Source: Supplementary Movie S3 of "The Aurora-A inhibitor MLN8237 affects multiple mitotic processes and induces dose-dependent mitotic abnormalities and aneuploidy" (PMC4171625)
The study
The authors treat human U2OS osteosarcoma cells with different doses of MLN8237, a small-molecule inhibitor of the mitotic kinase Aurora-A, and follow single cells by live microscopy. Cells are held at G1/S with thymidine, released, and given the drug 6 hours later, before mitosis.

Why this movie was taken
It is one of the example recordings of MLN8237-treated cells; the dose in this movie is not stated. Single panel, label-free Differential Interference Contrast (grey relief image, no fluorescent markers), 40x objective, one frame every 5 min. The printed clock runs from 0 to 385 min (78 frames); what its zero corresponds to is not stated. Scale bar 10 µm.

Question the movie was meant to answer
How do cells treated with the inhibitor behave over time as they go into and through mitosis, and what do they look like afterwards?

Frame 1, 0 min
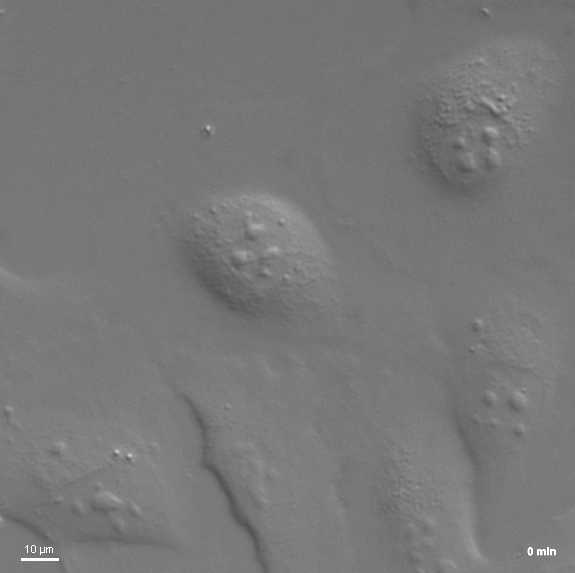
These are human U2OS osteosarcoma cells, synchronised at G1/S, released, and given MLN8237 six hours later so that they meet Aurora-A inhibition before dividing. Normally Aurora-A, activated at centrosomes and by TPX2 on spindle microtubules, drives centrosome maturation and separation and bipolar spindle assembly. The cell rounds up, disassembles its nucleoli and nuclear envelope, aligns its chromosomes, satisfies the spindle checkpoint, and then splits into two daughters that flatten again. In the study's vehicle-treated control movie, two cells cleave only 20–30 min after rounding. With the kinase inhibited, other work in U2OS finds multipolar, disorganised and some monopolar spindles (PMC3226445), and elsewhere delayed mitosis and missegregation, with severity depending on dose, which is not given here. The movie asks how these cells get through mitosis and what kind of cells come out.

At this point every cell whose nucleus can be made out is still in interphase: refractile nucleoli persist, and no condensed chromosomes or metaphase plate are visible. Most cells are spread thin, and one flat cell shows several nucleoli within a faint nuclear outline, with granular cytoplasm beside it. One neighbour is thicker and domed, and may be retracting its edges ahead of mitosis, but it keeps its nucleoli, so it is probably in G2 or at most early prophase. Without a label, DIC cannot report kinase activity or spindle shape directly.

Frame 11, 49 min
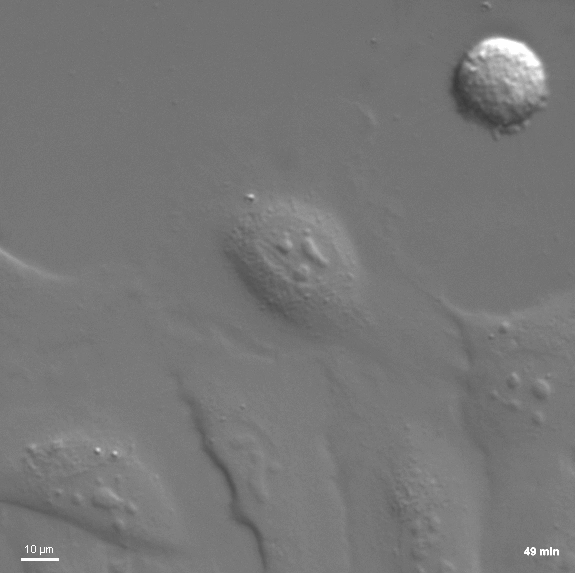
The cell with four nucleoli and granular cytoplasm beside its nucleus has entered mitosis despite the drug. Its nucleoli are distinct at 14 min and blurred by 24 min, while it is still flat. It then pulls in abruptly, within the next 5 min, is a thick, slightly oval body by 35 min, and by 49 min is a sphere about 25 µm across. This order fits rising Cdk1–cyclin B activity shutting down rDNA transcription and dissolving the nucleoli; focal adhesions then disassemble, and RhoA-driven cortical tension with osmotic swelling rounds the cell. Its withdrawal uncovers a neighbour's taut, concave edge. Small protrusions along its border are probably retraction remnants or blebs; early death is less likely, given the preceding nucleolar loss. Residual Aurora-A activity or other routes to Cdk1 activation could allow entry. No metaphase plate can be made out, so spindle state is unknown.

The earlier suspicion about the domed neighbour is not supported: it has flattened slightly, and its nucleoli have rearranged, perhaps partly fused, but persist.

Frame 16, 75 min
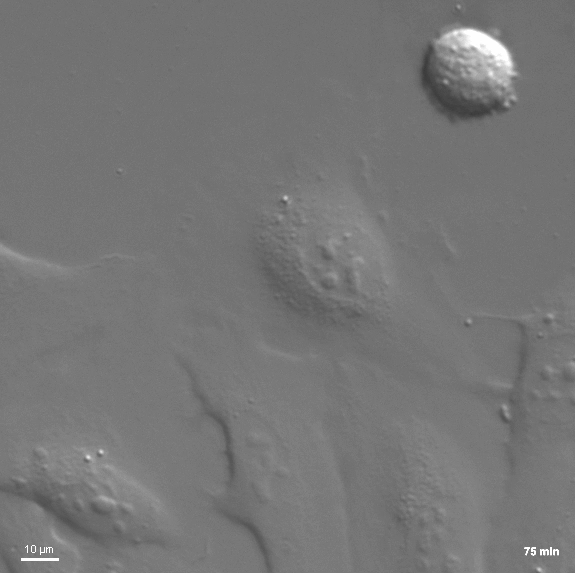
The rounded cell remains in mitosis without dividing, now at least 40 min after it rounded up. It shows no elongation or cleavage furrow, so there is no sign yet of anaphase or cyclin B destruction. That already exceeds the 20–30 min from rounding to cleavage of two cells in the study's vehicle-treated control movie, so a delay may be starting. Unattached kinetochores may be holding the checkpoint on. The same optics show a chromosome plate in those controls; none can be made out here, which fits failed alignment but could also be a plate seen face-on or masked by the cell's coarse granules. Small protrusions come and go around its border; a larger one at 64 min has shrunk by 75 min. They are probably blebs, where pressure lifts membrane off the contractile cortex before actomyosin pulls it back. With no progressive fragmentation, this does not look like apoptosis. The cell has also shifted several micrometres, as expected with weak adhesion.

The domed neighbour keeps its nucleoli and flattens further, with faint ruffles at its margin. Another interphase neighbour withdraws its edge by about 15 µm, leaving a thin tether, probably a retraction fibre; its persistent nucleoli show it is still in interphase.

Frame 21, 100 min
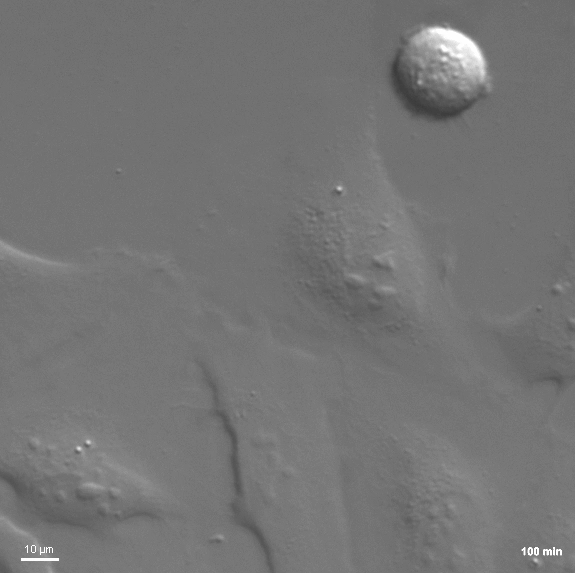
The mitotic cell is still held before anaphase. It has now been rounded for at least 65 min, about 75 min after its nucleoli blurred, with no elongation or furrow. That is more than twice the 20–30 min between rounding and cleavage in the study's vehicle-treated control movie, and fits a checkpoint kept active by poorly attached chromosomes, though with so few cells and no visible spindle this remains an inference. Its small blebs still come and go and it drifts about 8 µm, so its cortex remains active and its adhesion weak, without signs of death.

The interphase cells keep moving. The formerly domed neighbour shifts its nucleus and granular cytoplasm together by roughly 10 µm, while a thin lamella spreads toward the mitotic cell, probably through actin-driven protrusion and traction. Its nucleoli change arrangement but persist, so it has not entered mitosis. The retracting neighbour loses its long straight margin mostly between 89 and 95 min and pulls its body away toward the field's edge, suggesting that rear adhesions released abruptly under tension.

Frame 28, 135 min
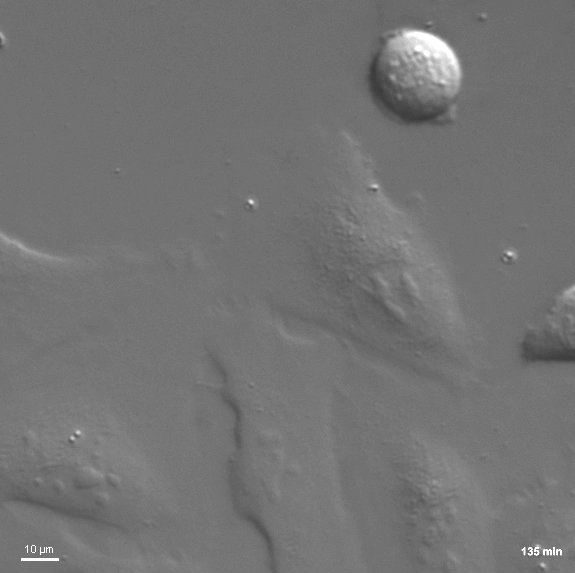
The mitotic cell is still held before anaphase, now rounded for at least 100 min and about 110 min past nucleolar blurring, with no elongation or furrow. That is more than three times the 20–30 min from rounding to cleavage in the study's vehicle-treated control movie, and makes a real delay likely. Aurora-A inhibition probably leaves a faulty spindle whose unattached kinetochores keep the checkpoint inhibiting APC/C, so cyclin B and securin persist; DIC cannot show this. The cell drifts about 6 µm and small blebs recur at its border, without the widespread blebbing or fragmentation of apoptosis.

The retracting neighbour, now only partly in view at the field's edge, stays spread until 124 min, then its margin snaps back by 129 min, and by 135 min it is a thick mound with a blunt edge. Its nucleoli were still visible at about 95–100 min, before its nucleus left the field, so this could be the start of mitotic rounding; abrupt adhesion release under actomyosin tension is the alternative.

The formerly domed cell's thin extension toward the mitotic cell shortens by 135 min, while its nucleoli become elongated, as one did briefly around 50–65 min, perhaps as its nucleus is stretched or rotated. They persist, so it remains in interphase or at most early prophase.

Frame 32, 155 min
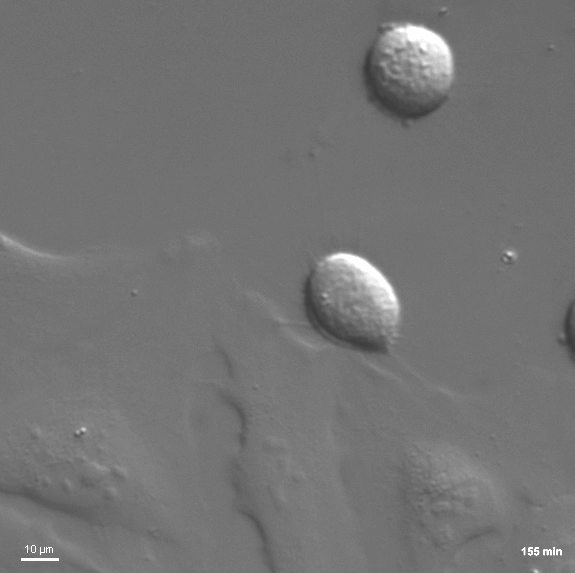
The formerly domed cell now very probably enters mitosis, a second entry despite the drug. Its rod-shaped nucleoli are clear at 140 min and fainter by 145 min while it is still spread, and its margin tightens into a concave arc. By 150 min it has pulled in and thickened with its nuclear border still partly traceable, and by 155 min it is an ovoid about 25 µm across, with thin retraction fibres marking its former attachments. Contraction thus seems to begin in prophase, as known when Cdk1 loosens adhesions and nuclear Ect2 is exported to activate RhoA.

The retracting neighbour at the field's edge has gone from a blunt mound to a rounded border by 140 min and stays round to 155 min, making it a likely third mitotic entry, since it still had nucleoli some 40 min earlier; its nucleus is now out of view.

The first mitotic cell remains spherical and unfurrowed at least 120 min after rounding, with small blebs, so its pre-anaphase delay continues without signs of death.

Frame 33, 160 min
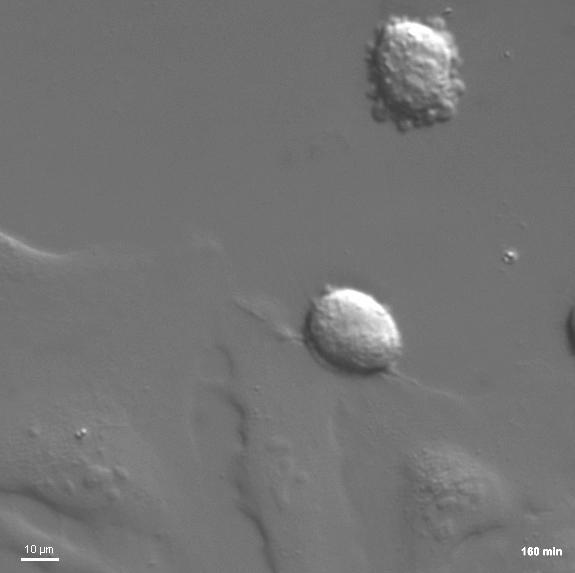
The long-delayed mitotic cell abruptly changes its cortical behaviour, at least 125 min after rounding. Its border was nearly smooth at 155 min; by 160 min blebs of roughly 2–4 µm cover almost the whole circumference, and its body has lengthened from a near-sphere into a blunt oval. This probably marks mitotic exit: as APC/C destroys cyclin B and Cdk1 activity falls, RhoA and myosin II remodel the cortex, and pressure lifts weakly attached membrane into blebs. The elongation fits anaphase, but no separated chromosomes or furrow can be seen, and blebbing all round, rather than mainly at the poles, would also fit disorganised exit without proper segregation. Apoptosis becomes a serious alternative; later fragmentation or respreading should decide.

The second cell continues mitotic rounding. Its pointed end is drawn in and its body moves about 7 µm toward the spread cells, while tethers at opposite ends still anchor it, suggesting that the remaining adhesions release unevenly under tension.

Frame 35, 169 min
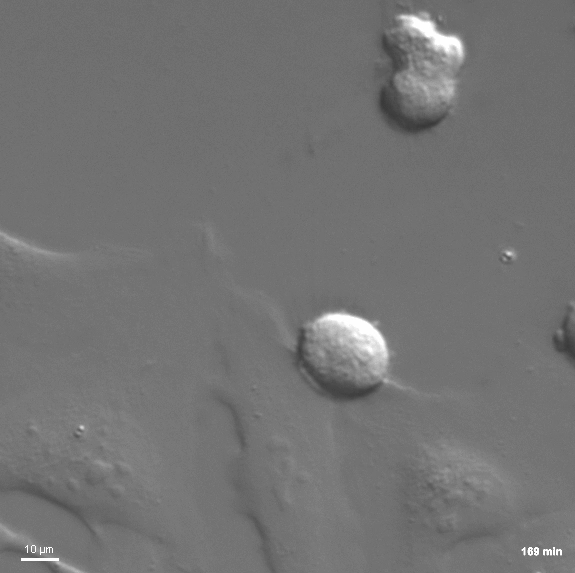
The long-delayed mitotic cell constricts at its middle, about 130 min after rounding, so it has probably escaped its pre-anaphase hold and is attempting cytokinesis. A waist with a notch on each side appears by 165 min, and at 169 min it separates a smooth, round lobe from an irregular one. Blebs largely subside as this happens, making the 160 min burst more likely a mitotic-exit event than apoptosis; dividing control cells of the same study also bleb at their poles. Falling Cdk1 activity probably let centralspindlin and Ect2 activate RhoA at the equator, building an actomyosin ring. The furrow stays shallow over these 5 min, whereas a control cell's waist halves in the same time, and it cuts deeper on one side; the irregular lobe carries a second indentation. That could be polar cortical instability or an extra furrow from a multipolar spindle; DIC cannot show how the chromosomes segregated.

The second mitotic cell becomes nearly spherical, still tethered, and moves another 7 µm or so toward the spread cells, without a furrow. The rounded edge cell now bears a few blebs, which could be ordinary mitotic blebbing or the start of its exit; most of it is out of view.

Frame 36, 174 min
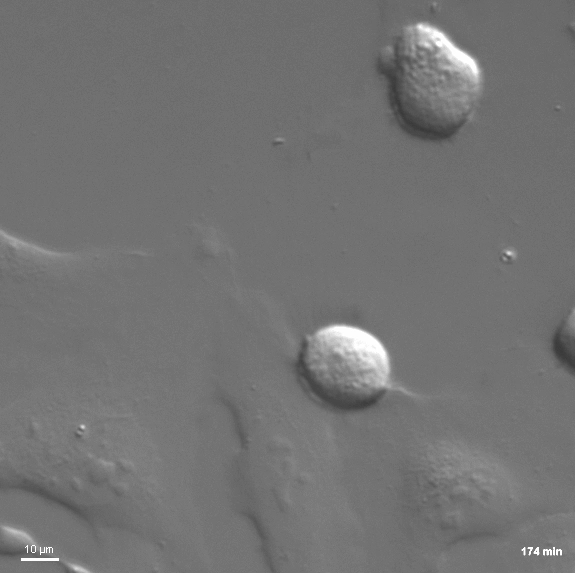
The long-delayed mitotic cell loses its furrow: the waist between its two lobes disappears within 5 min, leaving one rounded body about 29 µm long with a shallow shoulder on one side and a small bleb on the other. Ingression was therefore not yet committed to cleavage, and may have been unstable cortical contraction during mitotic exit rather than a true contractile ring. A ring lacking an organised central spindle can lose focused RhoA activity and relax. Other work links Aurora-A to central-spindle assembly, and blocking it with antibodies in HeLa cells after chromosome alignment let furrows form and then abort (PMC4685928), so the drug could contribute. The lobes might instead have rotated to overlap, or the furrow may reform. If regression lasts, one tetraploid cell would result.

The second mitotic cell stays rounded and unfurrowed, still tethered, and drifts about 3 µm, consistent with a pre-anaphase state. The edge cell's blebs disappear while it stays round, weakening the suggestion of its mitotic exit.

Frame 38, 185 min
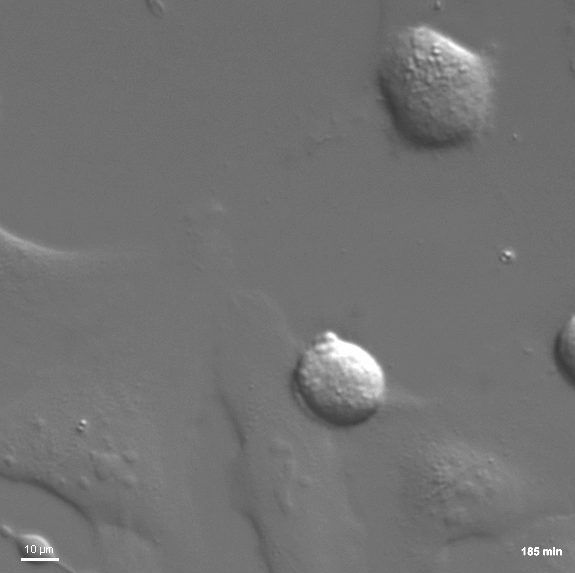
The long-delayed mitotic cell is respreading as a single body, so the furrow seen at 169 min has so far produced no daughters. Its side bleb and shoulder are gone by 180 min as thin, ruffled edges appear. By 185 min it has widened from about 23 to 29 µm and become flatter, with granules clustered toward one side. As Cdk1 activity falls, integrin adhesions probably rebuild while Rac-driven actin protrusion replaces the rounded, contractile cortex. This respreading argues strongly against apoptosis and for mitotic exit without division, through slippage past the checkpoint or failed cytokinesis. A tetraploid cell is the likely product, but no nucleus has visibly reformed, and two overlapping daughters are not fully excluded.

The second mitotic cell stays rounded and unfurrowed, at least 30 min after rounding. One tether fades, probably loosening, and a small cluster of blebs appears on one side by 185 min; such local blebbing does not yet indicate exit.

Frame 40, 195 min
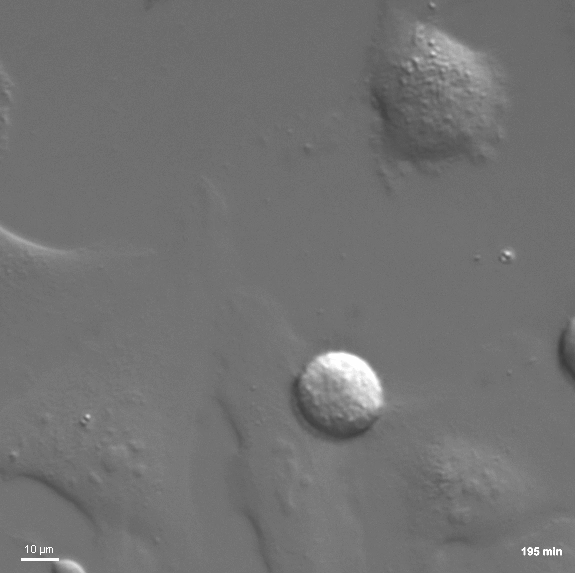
The long-delayed mitotic cell keeps returning to an interphase-like shape as one body, strengthening the case for exit without division. It widens from about 30 to 35 µm while its relief weakens. By 189 min thin, ruffled margins extend on several sides, and by 195 min small protrusions reach outward along its lower border. Actin-driven protrusion and new integrin adhesions are probably replacing the contractile mitotic cortex as Cdk1 activity falls. Neither a cleft nor a second cell margin appears as it thins, so overlapping daughters become less likely. Coarse granules still crowd its thick centre and no nuclear outline or nucleoli can be made out, so whether it reforms one nucleus, several or micronuclei remains open.

The second mitotic cell loses its bleb cluster by 189 min and stays a smooth sphere about 23 µm across, with a thin tether remaining. The blebbing was therefore transient cortical activity, not mitotic exit. At least 40 min after rounding it remains unfurrowed and shows no chromosome plate, already past the 20–30 min that two vehicle-treated control cells took to cleave.

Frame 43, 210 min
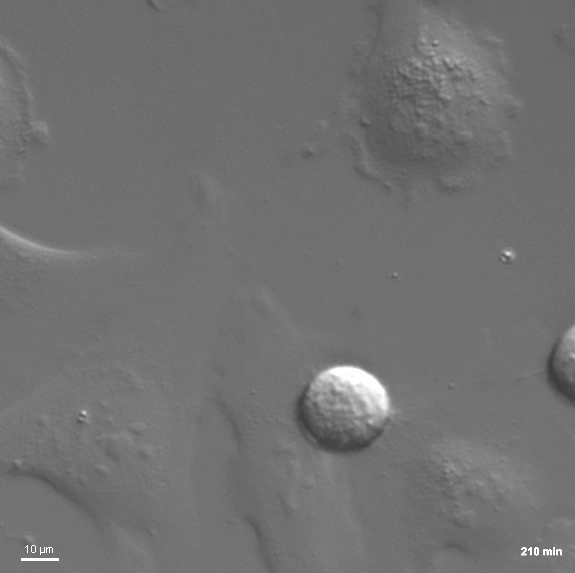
The formerly delayed mitotic cell is completing its return to a spread, interphase-like shape as one body. Its width grows from about 35 to 44 µm as its relief flattens, and by 210 min a thin ruffled lamella surrounds most of it. Rac-driven actin polymerisation, with new integrin adhesions holding the advancing margin, probably drives this. No cleft or second outline emerges as it thins, further supporting exit without division. Granules crowd one side of the centre beside a smoother, lumpy area that could be reforming nuclear material, but no nuclear border or nucleoli are clear, so nuclear number and ploidy remain unknown.

The second mitotic cell remains spherical and unfurrowed, at least 55 min after rounding, about twice the control time from rounding to cleavage, so it too looks delayed. A bleb cluster about 5 µm wide appears at 200 min and is gone by 205 min, again pointing to transient cortical release rather than exit. The cell drifts about 4 µm but keeps fine retraction fibres. The edge cell, rounded for about 70 min, comes further into view and is also tethered by a fibre, compatible with mitosis.

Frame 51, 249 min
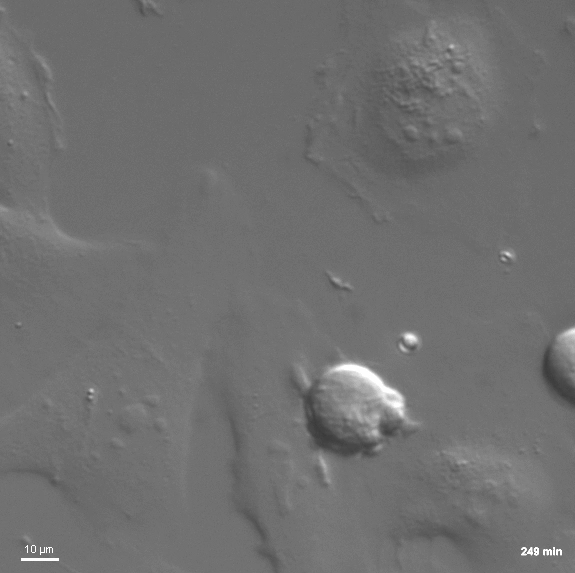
The second mitotic cell leaves its rounded state in a way that repeats the first cell's disorderly exit. It stays spherical to 230 min, and fine blebs and spikes roughen its border by 235 min, about 80 min after rounding, a shorter hold than the first cell's but still well beyond the 20–30 min of control cells. Blebs cover most of its circumference at 240 min. By 245 min it is two-lobed, with a ruffled protrusion beside the notch, but by 249 min the lobes have largely merged into one body with blebs on one side. Falling Cdk1 activity probably released RhoA-driven contraction without a stable equatorial ring; a later furrow remains possible. Small flat extensions around its base may be the first renewed adhesion.

The first cell's lamella spreads to about 60 µm across, still without a cleft. Two smooth bodies about 4 µm wide and one or two smaller ones now stand out in a granule-free zone, partly enclosed by a faint curved border. They are probably reassembled nucleoli in a rebuilt nucleus, fitting return to interphase, though micronuclei are not excluded. The edge cell remains rounded, now for nearly 110 min.

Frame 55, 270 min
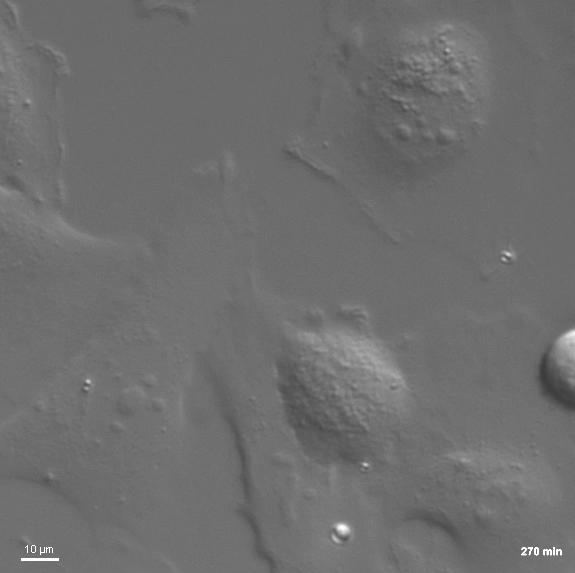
The second mitotic cell now also leaves mitosis as a single body, so the lobes at 245–249 min were another failed or abortive cleavage, and the later furrow I left open has not appeared. By 254 min its blebs and notch have been absorbed, leaving one pointed mound. It then widens from about 26 to 34 µm by 270 min as its relief falls, and ruffled lamellae push out on the side opposite a remaining retraction fibre, which fades into the spreading margin. Rac-driven actin and renewed integrin adhesion are probably replacing cortical contraction, as in the first cell. No second margin or cleft emerges, making a tetraploid product likely, but its surface is granular and no nucleus is visible.

The first cell's smooth bodies, three or four in a row, persist beside the granules, with the faint curved border still partly enclosing their granule-free zone. Their stability and this border favour nucleoli over passing vesicles, though micronuclei remain possible. Its ruffled edge advances several micrometres.

The edge cell stays round, about 130 min after rounding, possibly another prolonged mitosis.

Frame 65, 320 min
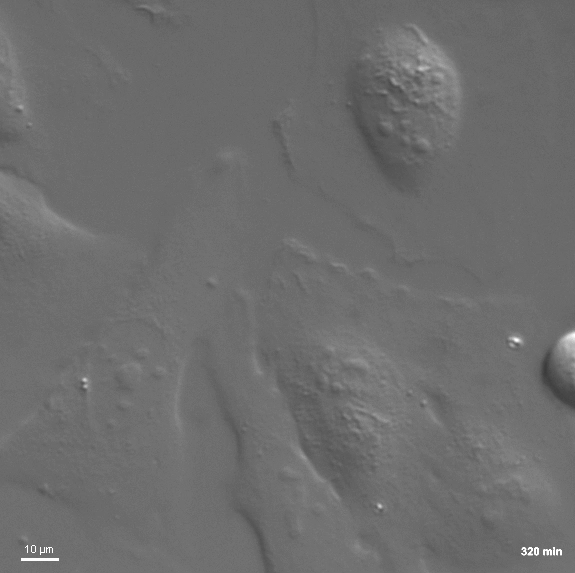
The second mitotic cell completes its return to an adherent, interphase-like state without dividing. A broad ruffled lamella is already out by 280 min, and by 320 min its leading edge has advanced nearly 20 µm while the body has flattened, with no cleft or second margin emerging. From about 295 min granules collect on one side, leaving a smoother area with a few raised, elongated bodies. This sorting suggests that a nucleus is excluding organelles and rebuilding nucleoli; micronuclei or a lobed nucleus remain possible, as no nuclear border is clear.

The first cell reverses part of its spreading. From about 284 min its granular body narrows from roughly 32 to 28 µm, thickens and tapers at one end, although a faint ruffled margin persists well beyond it. Actomyosin contraction, perhaps during polarisation for migration, probably drives this. Its smooth bodies persist, arguing against renewed mitosis, and no blebs or fragments suggest apoptosis.

The edge cell remains rounded, now for about 180 min, so a long mitotic hold stays plausible, though unproven.

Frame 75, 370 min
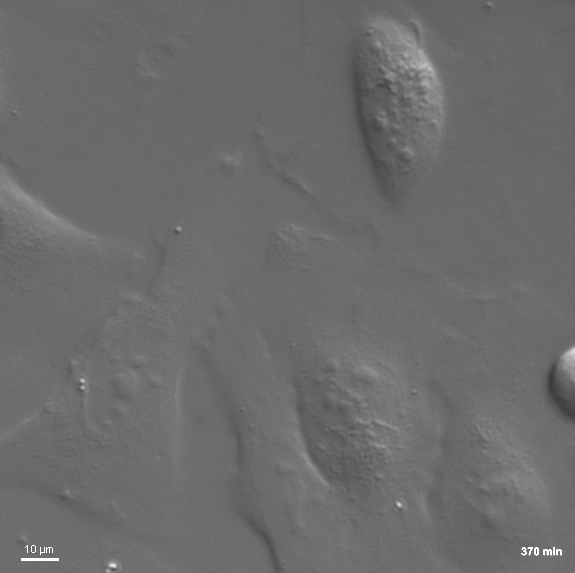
Both cells that failed to divide stay single, living and adherent, and they now look like interphase cells in different states of spreading. The second draws its granules into a denser cluster on one side, leaving a smoother zone with several raised bodies, the largest about 7 µm long, that keep their arrangement. This strengthens the case for a rebuilt nucleus with multiple nucleoli, organelles gathering beside it, though lobes or micronuclei remain possible without a visible nuclear border. Its thin front persists while a groove lengthens between it and the neighbouring spread cell, probably as the two margins pull apart.

The first cell continues to narrow, from about 28 to 24 µm, while lengthening from roughly 45 to 50 µm into a spindle. Its smooth bodies are carried along in the same order and stay traceable beside the granules, so its nuclear structures probably elongate with it. Gradual change without blebs or fragments favours actomyosin-driven elongation over apoptosis; weakened adhesion could contribute.

The edge cell is still round after about 230 min, consistent with a very long mitotic hold, but detachment or death without fragmentation cannot be excluded.

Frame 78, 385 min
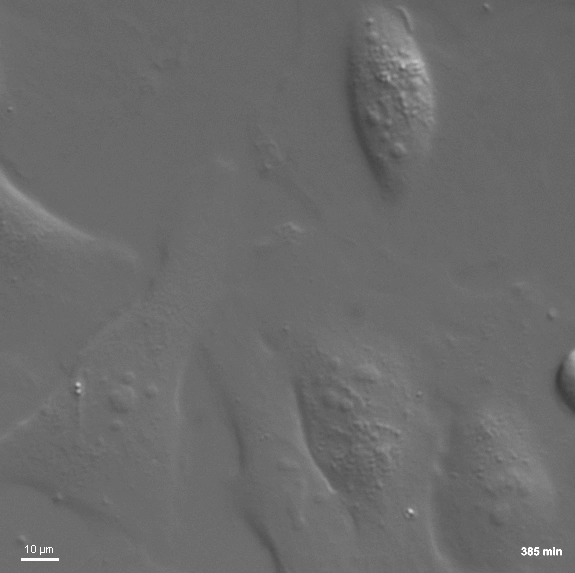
Both cells that left mitosis without dividing end the recording alive, single and attached, with no second rounding, blebbing or fragmentation. Little changes in these last 15 min. The second cell keeps its granule cluster beside the smoother zone, and its raised bodies hold their arrangement, favouring a stable rebuilt nucleus over passing vesicles. Its ruffled front breaks into small patches and fades, probably as local Rac-driven actin protrusion subsides. The groove beside it broadens while the neighbour grows more domed, as if that cell is contracting its near margin.

The first cell stays spindle-shaped and moves about 2 µm, so its narrowing has nearly stopped. The edge cell is still round after about 245 min, its fate unresolved.

Overall, these cells entered mitosis, stayed rounded for about 125 and 80 min before blebbing, furrowed abortively and respread whole. In the study's vehicle-treated control movie, two cells instead cleave into two daughters 20–30 min after rounding. That contrast suggests tetraploid products of faulty spindles or failed cytokinesis, but DIC shows neither spindle nor DNA content.

